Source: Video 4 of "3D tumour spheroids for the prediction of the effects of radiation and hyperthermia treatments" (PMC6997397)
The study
The authors treat spheroids grown from human cancer cell lines with radiation, heat at 47 °C, or both, and follow them for three weeks, to test whether doses matched by colony survival in flat culture give matching responses in 3D.

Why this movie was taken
It is one of two videos cited for combined treatment, this one for combinations with 5 Gy. The caption gives no dose; it is probably 5 Gy plus 60 CEM43 (a heat dose unit), but this is unsure. The spheroid is most likely HCT116 colorectal carcinoma seeded at 4000 cells and treated 96 h later. It sits in a round-bottomed low-attachment well. Single panel: phase contrast (grey) overlaid with propidium iodide fluorescence (orange-red), which marks dead cells. Parts outside the focal plane may not show in fluorescence. Images every 4 h; the printed clock runs from 0 to 21 days after treatment. Half the medium was renewed every three days. Scale bar 1.00 mm; field 4.34 x 3.25 mm.

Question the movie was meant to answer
How do the spheroid's size, structure, surroundings and dead-cell staining change, if at all, after combined treatment, and where?

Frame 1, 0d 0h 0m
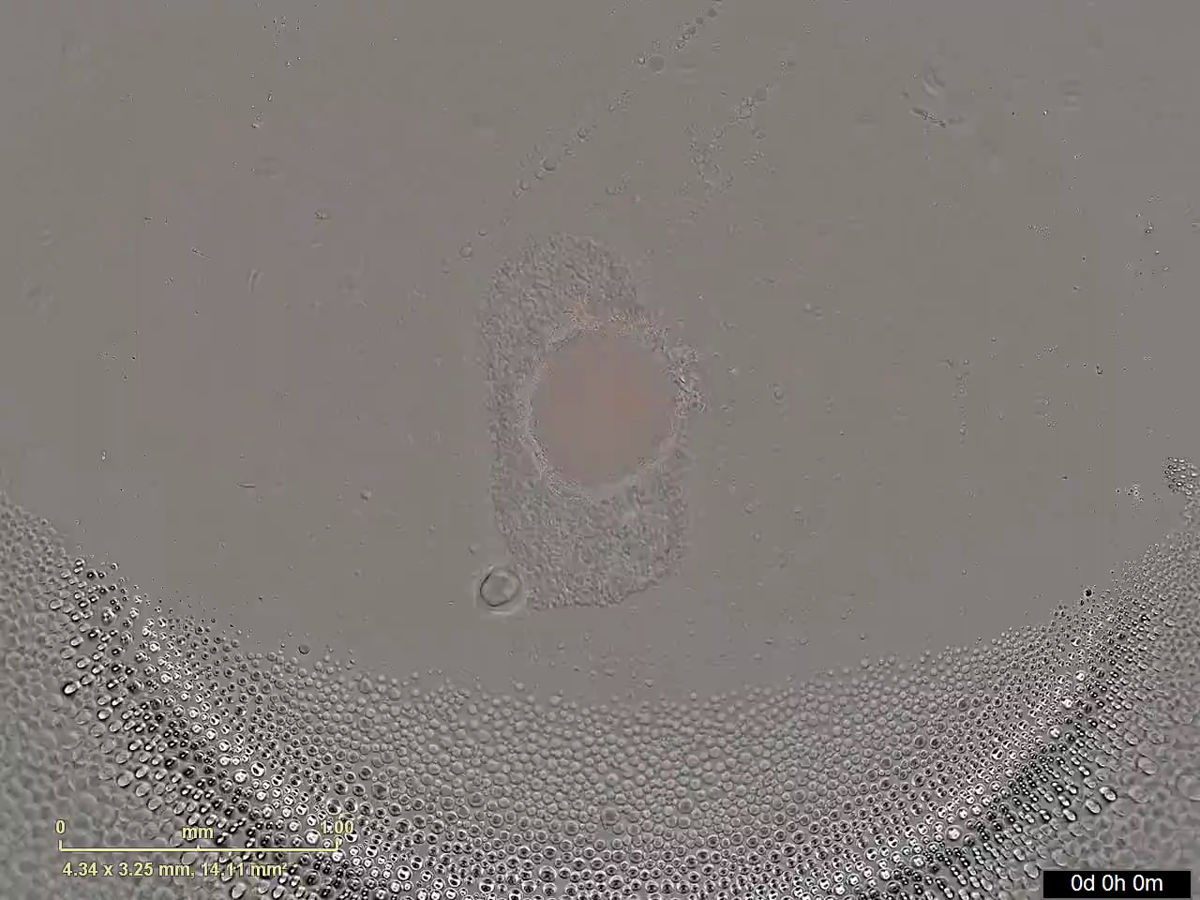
The system is a tumour spheroid, probably HCT116 colorectal carcinoma cells that have bound one another, largely through E-cadherin junctions, because the low-attachment well gives them nothing else to hold. In spheroids of this size, cells near the rim generally get the most oxygen and nutrients and divide most, while deeper cells slow down and may become hypoxic or die. The combined treatment attacks this in two ways: radiation breaks DNA, so many cells die only after attempting division, whereas 47 °C denatures proteins and can kill within hours to days, including non-dividing cells. Heat also impairs DNA repair. The experiment asks whether enough clonogenic cells survive to rebuild the mass.

At time zero the spheroid is a compact, rounded body about 0.5 mm across. A faint granular rim already follows its edge and is thickest on one flank, so some cells are probably loosely attached from the start, although the view is fogged. Propidium iodide, which enters cells only once their membranes leak, gives a weak, diffuse signal over the spheroid and a little at its edge, so there is no sign yet of widespread membrane rupture, though dead cells out of focus could be missed. The sharply bordered, rippled apron around it, roughly 1.3 mm long, and the packed round bodies in the surrounding arc are probably condensation or a liquid film on the plate, not cells.

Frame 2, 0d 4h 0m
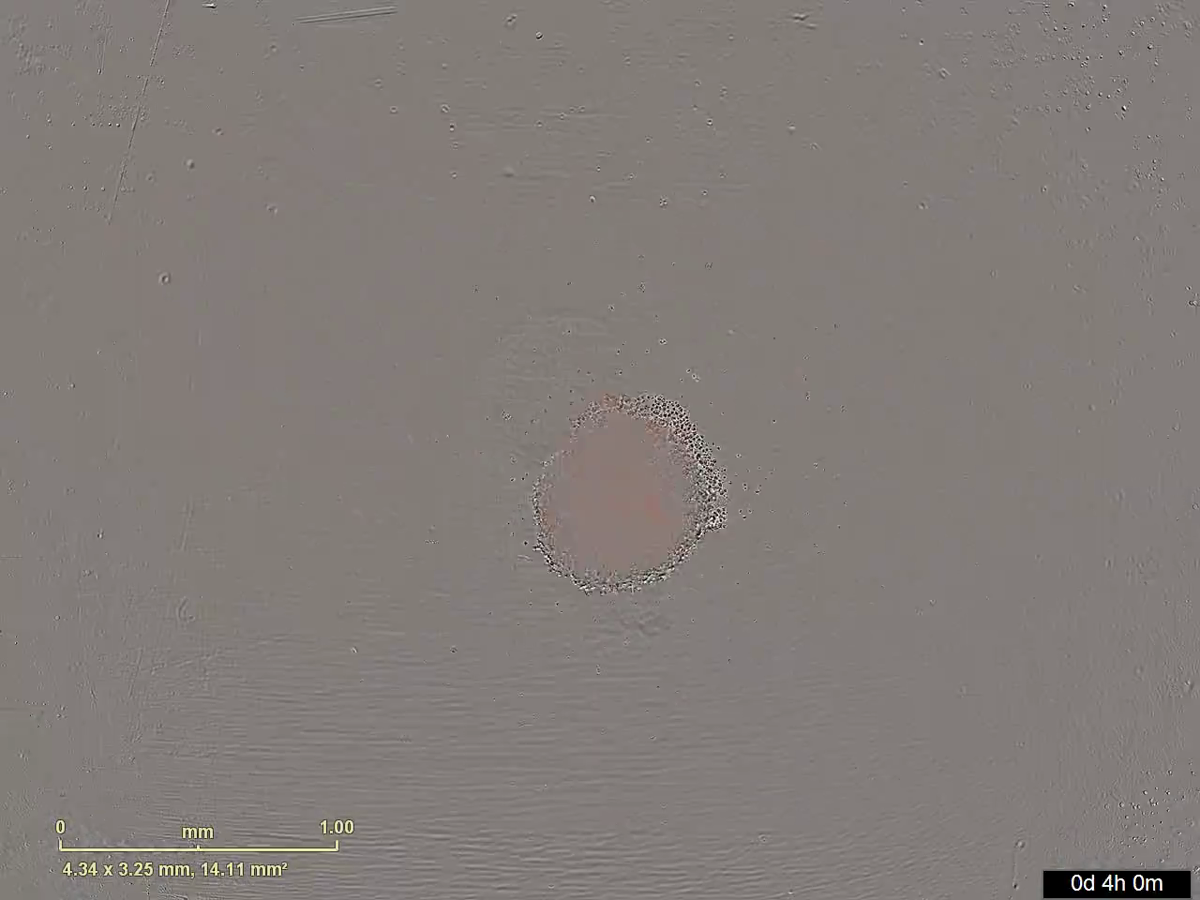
The spheroid's outermost cells are only loosely held. A fringe of small, rounded, separate cells rings the compact core, thickest along the flank where a faint rim already showed, with a few scattered beyond it. Including this fringe, the body is about 0.7 mm wide, against roughly 0.65 mm for core plus rim in the fogged first view, so most of the fringe may simply have come into clear view. In other movies of this study, a spheroid shows a ring of rounded rim cells at time zero, and one that later enlarges wears such a fringe at 4 h. The fringe is therefore not evidence of lethal damage by itself, although heat, which can collapse the cytoskeleton and weaken junctions within hours, may have loosened more cells here. Four hours is early for radiation deaths that follow failed division.

Propidium iodide remains weak and patchy in the core and along parts of the rim. Most fringe cells show little of it, so they are rounded and loose without leaky membranes; they could be alive or in early apoptosis, and faint or out-of-focus staining could be missed.

The apron has faded along with the droplets, leaving only a faint trace where it lay.

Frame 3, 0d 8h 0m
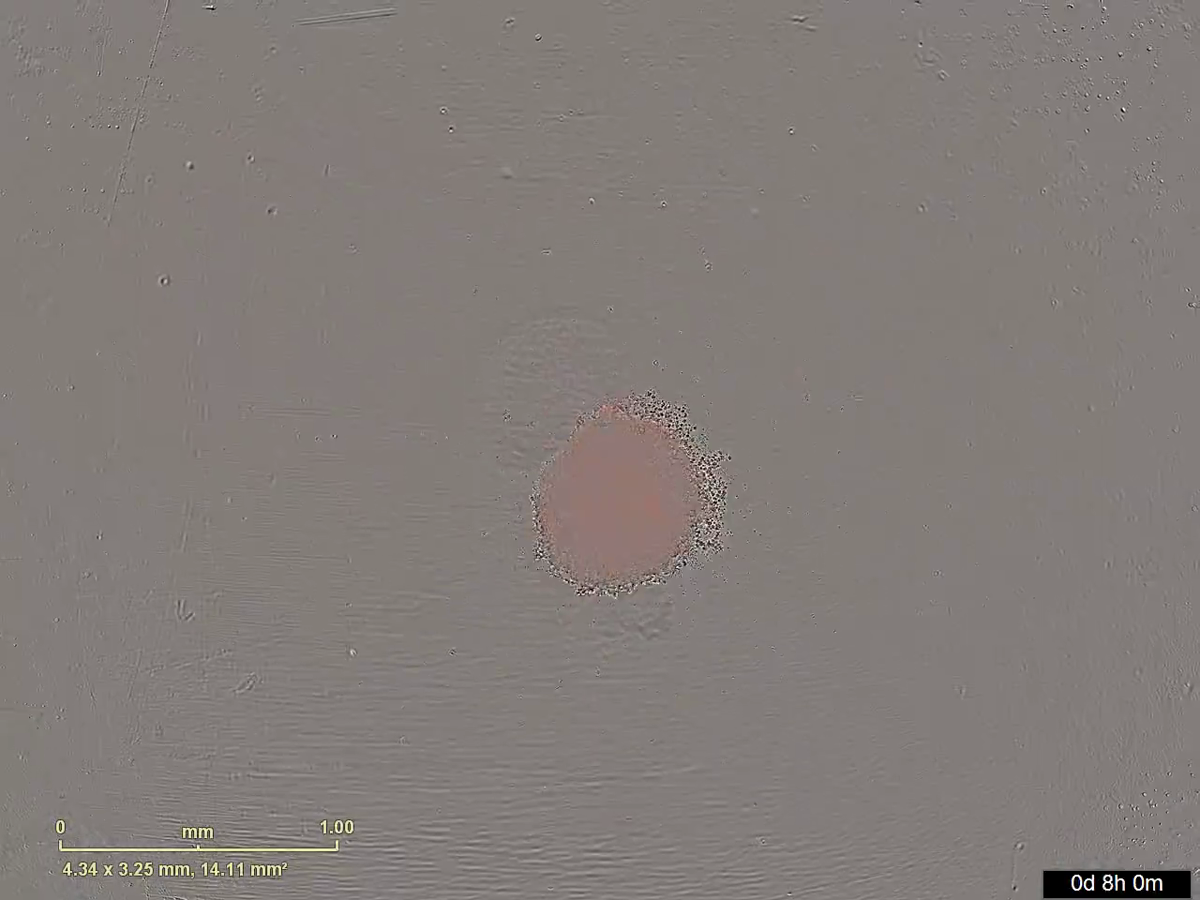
Membrane failure is probably spreading through the spheroid's compact body. Propidium iodide, patchy four hours ago, has roughly doubled and is now more even across the core and along its margin. Death within hours would fit direct heat killing, in which damaged proteins and membranes give way, better than radiation death after failed division. The timing alone is weak evidence, however: another spheroid of this study, which later enlarges, also gains dye over its first day, mostly in its centre. Slow dye diffusion into packed tissue, including cells already dying in a starved core, could produce much of the rise, and the blurred signal cannot show how deep the dead cells lie. Stain reaching the margin here points more toward treatment damage.

The loose outer cells still show little dye, so they have not become the main dead population. Thick tissue also sums more signal than a thin fringe, so the contrast may be exaggerated. The fringe has become more ragged and clumped, and fewer single cells lie beyond it. They may have settled back down the curved well or stuck to one another. Overall width stays near 0.7 mm, so neither growth nor rapid collapse is evident.

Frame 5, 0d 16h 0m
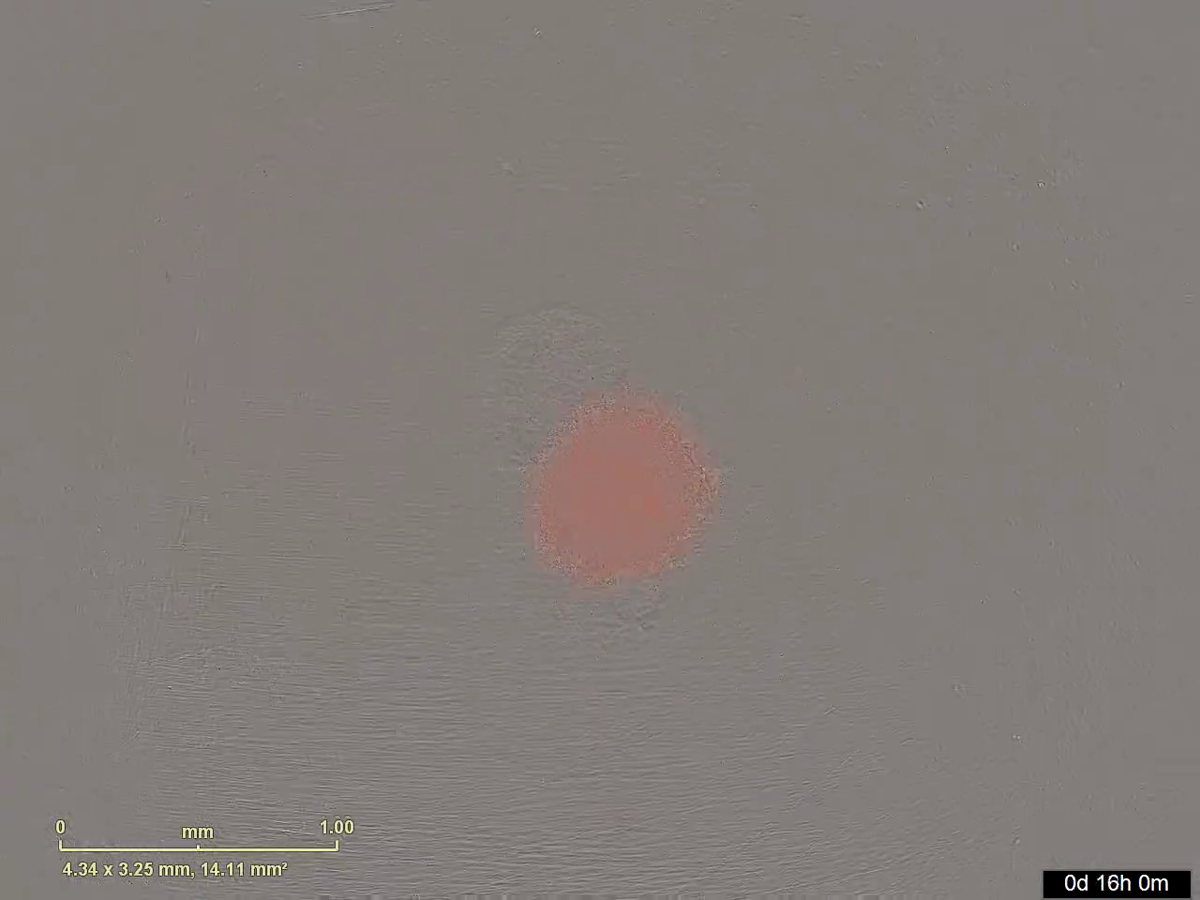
Cell death is probably deepening across the compact body. Propidium iodide there roughly doubles again over these eight hours, rising in steps. It now spans nearly the whole body, about 0.6 mm, up to its margin. The signal also spreads over the zone where largely unstained, rounded cells lay, but the focus has shifted and the fringe cells can no longer be seen one by one, so blurred core signal could cover them and their own death cannot be judged.

Heat remains a plausible main cause. HCT116 cells in flat culture take about 20 h to double (PMC5805969), and 5 Gy usually holds them in G2 first, so few would yet have died through failed mitosis. Gradual entry of dye into packed tissue must also contribute, so the rise overstates how fast cells are dying. The mass remains about 0.7 mm wide: dying cells are staying in place rather than dispersing, and stained tissue has not yet shrunk. Survivors could still be hidden among them.

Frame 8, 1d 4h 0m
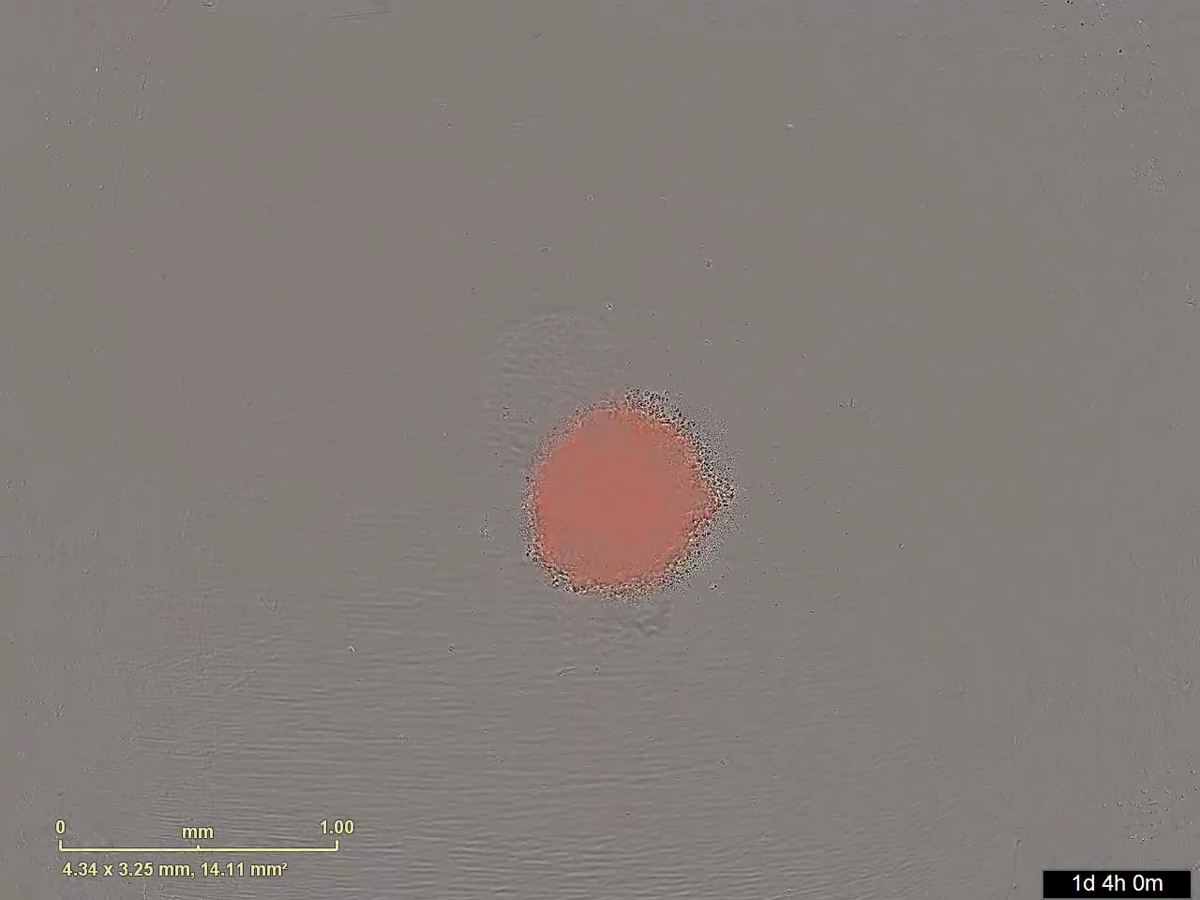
Cell death is still advancing through the compact body and now seems to be moving out into the inner part of the loose fringe. Propidium iodide rises gradually over these twelve hours. By the end, brighter stained spots line the body's margin, and the signal reaches further into the pointed flank where shed cells are thickest.

With focus restored, most outer fringe cells are sharp, round and largely unstained. They may be early apoptotic cells with intact membranes, DNA-poor fragments, or survivors that have simply let go, and dye exclusion cannot separate these. Faint staining in single cells could also be missed.

The steady rise fits delayed death after heat damage, though slow dye entry still contributes. Radiation-damaged cells could begin failing mitosis about now, but nothing here shows that. Overall width stays at 0.7–0.75 mm, with no clear regrowth or collapse.

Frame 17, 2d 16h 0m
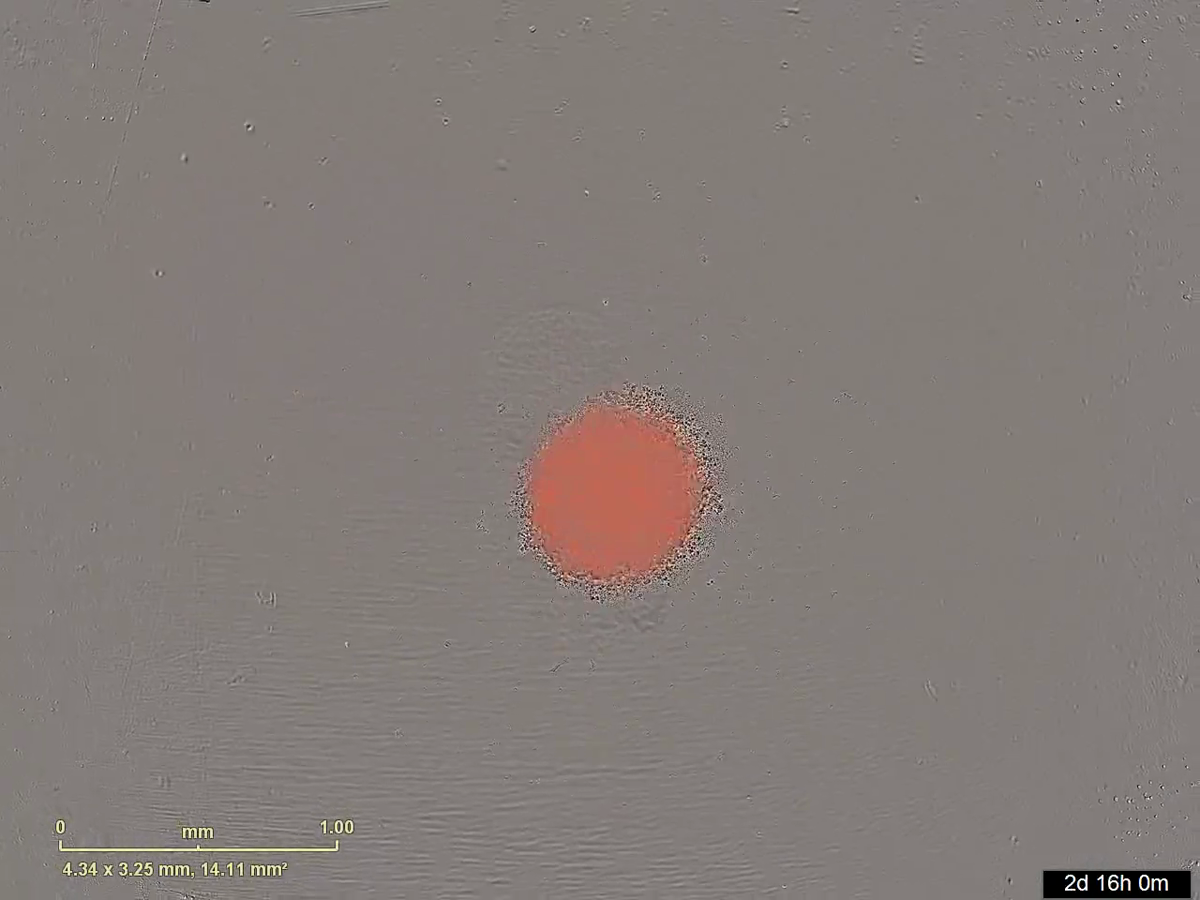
Death is still accumulating in the compact body, though more slowly, and nothing is visibly replacing the lost cells. Propidium iodide climbs most up to about two days, then nearly levels off, leaving the body more strongly and evenly stained. The slowdown suggests that most heat-damaged cells have lost membrane integrity, or that dye entry is nearing equilibrium. Cells released from G2 arrest could now be dying after faulty mitosis, but the dye cannot identify that route.

The stained body becomes rounder as its pointed flank blunts. Cells there have probably let go or settled against the mass, since dead tissue would not be expected to contract actively. Small, largely unstained bodies still ring it, now more evenly and a little thicker on the side that had fewest, so shedding probably continues. The body measures about 0.63 mm, or 0.7–0.75 mm with its fringe: essentially no net growth over 36 hours. Any survivors are arrested, too few to see, or offset by loss.

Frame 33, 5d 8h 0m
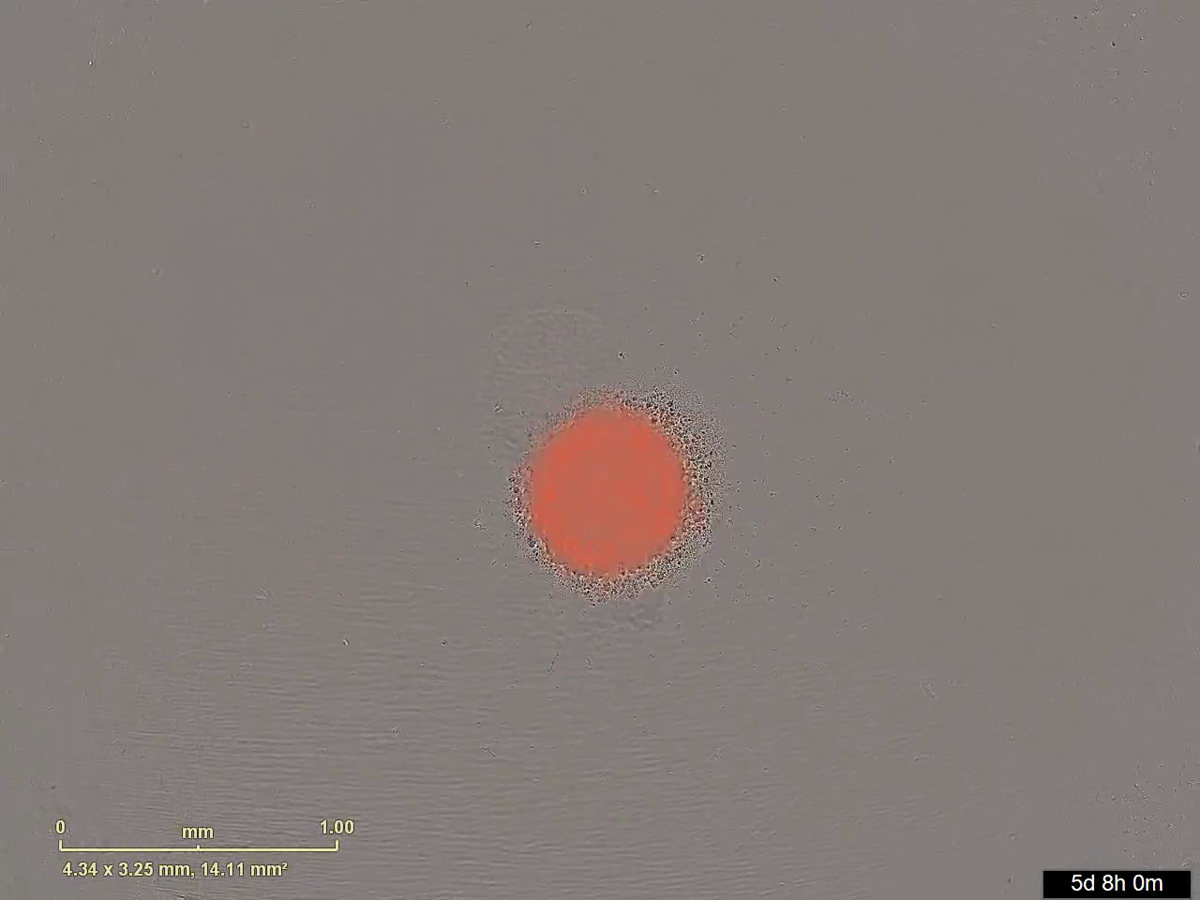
The dead spheroid body is slowly wearing away at its surface, and no surviving population is visibly rebuilding it. The propidium iodide-stained body shrinks gradually from about 0.63 to 0.59 mm while its margin becomes smoother. The fringe widens on its already thicker flank, so overall width hardly changes, at about 0.73 mm. This pattern suggests that dead cells are losing their junctions and crumbling into the surrounding debris, though loss of cell volume and compaction could also shrink the body.

Propidium iodide strengthens slightly, especially near the margin. A few late deaths, perhaps after radiation-damaged cells failed division, could add to this, but so could denser packing of stained nuclei.

The fringe now grades outward into finer grains and stays mostly unstained. Early apoptotic cells would not normally keep intact membranes for days, so DNA-poor fragments now seem likelier than a lasting early-apoptotic population. A few intact survivors could still be hidden among them.

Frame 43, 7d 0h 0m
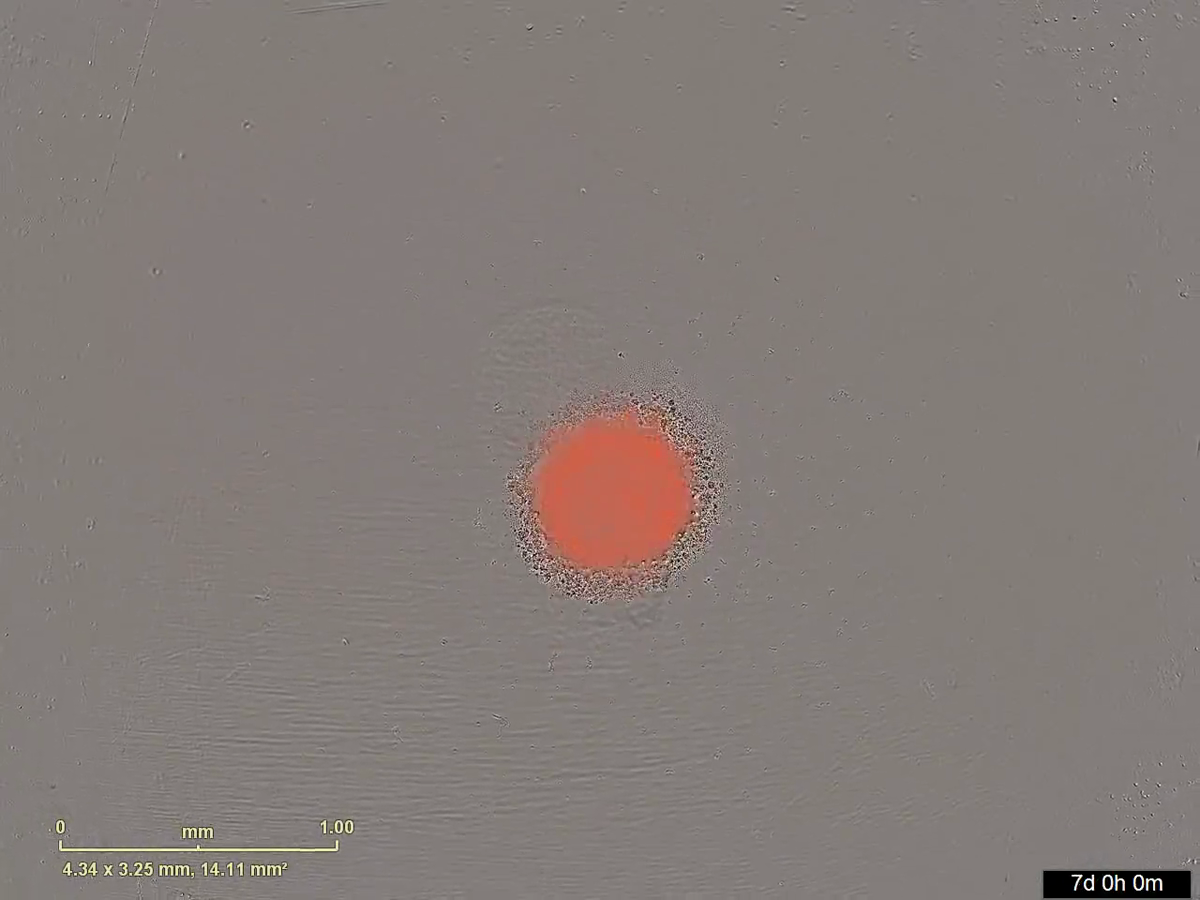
The dead body keeps crumbling at its surface, and the material it loses stays beside it as a thickening collar. The strongly propidium iodide-stained body shrinks gradually along one axis, from about 0.62 to 0.56 mm, but barely changes across the other (about 0.58 mm). At the two retreating faces, its margin turns from smooth to ragged, with weaker, patchy stain where the solid edge used to be. Dead cells there are probably losing their remaining attachments, and their DNA may be leaking out or being degraded by nucleases, which would weaken the dye signal.

The collar now holds some stained spots among mostly unstained grains, so it is not all DNA-poor fragments; some pieces probably still carry nuclei from recently shed dead cells. Its outer edge stays near 0.74 mm wide, which suggests dead tissue is being converted to debris without net growth. A few viable cells could be hidden in the collar, but a week after treatment no compact, unstained outgrowth is visible.

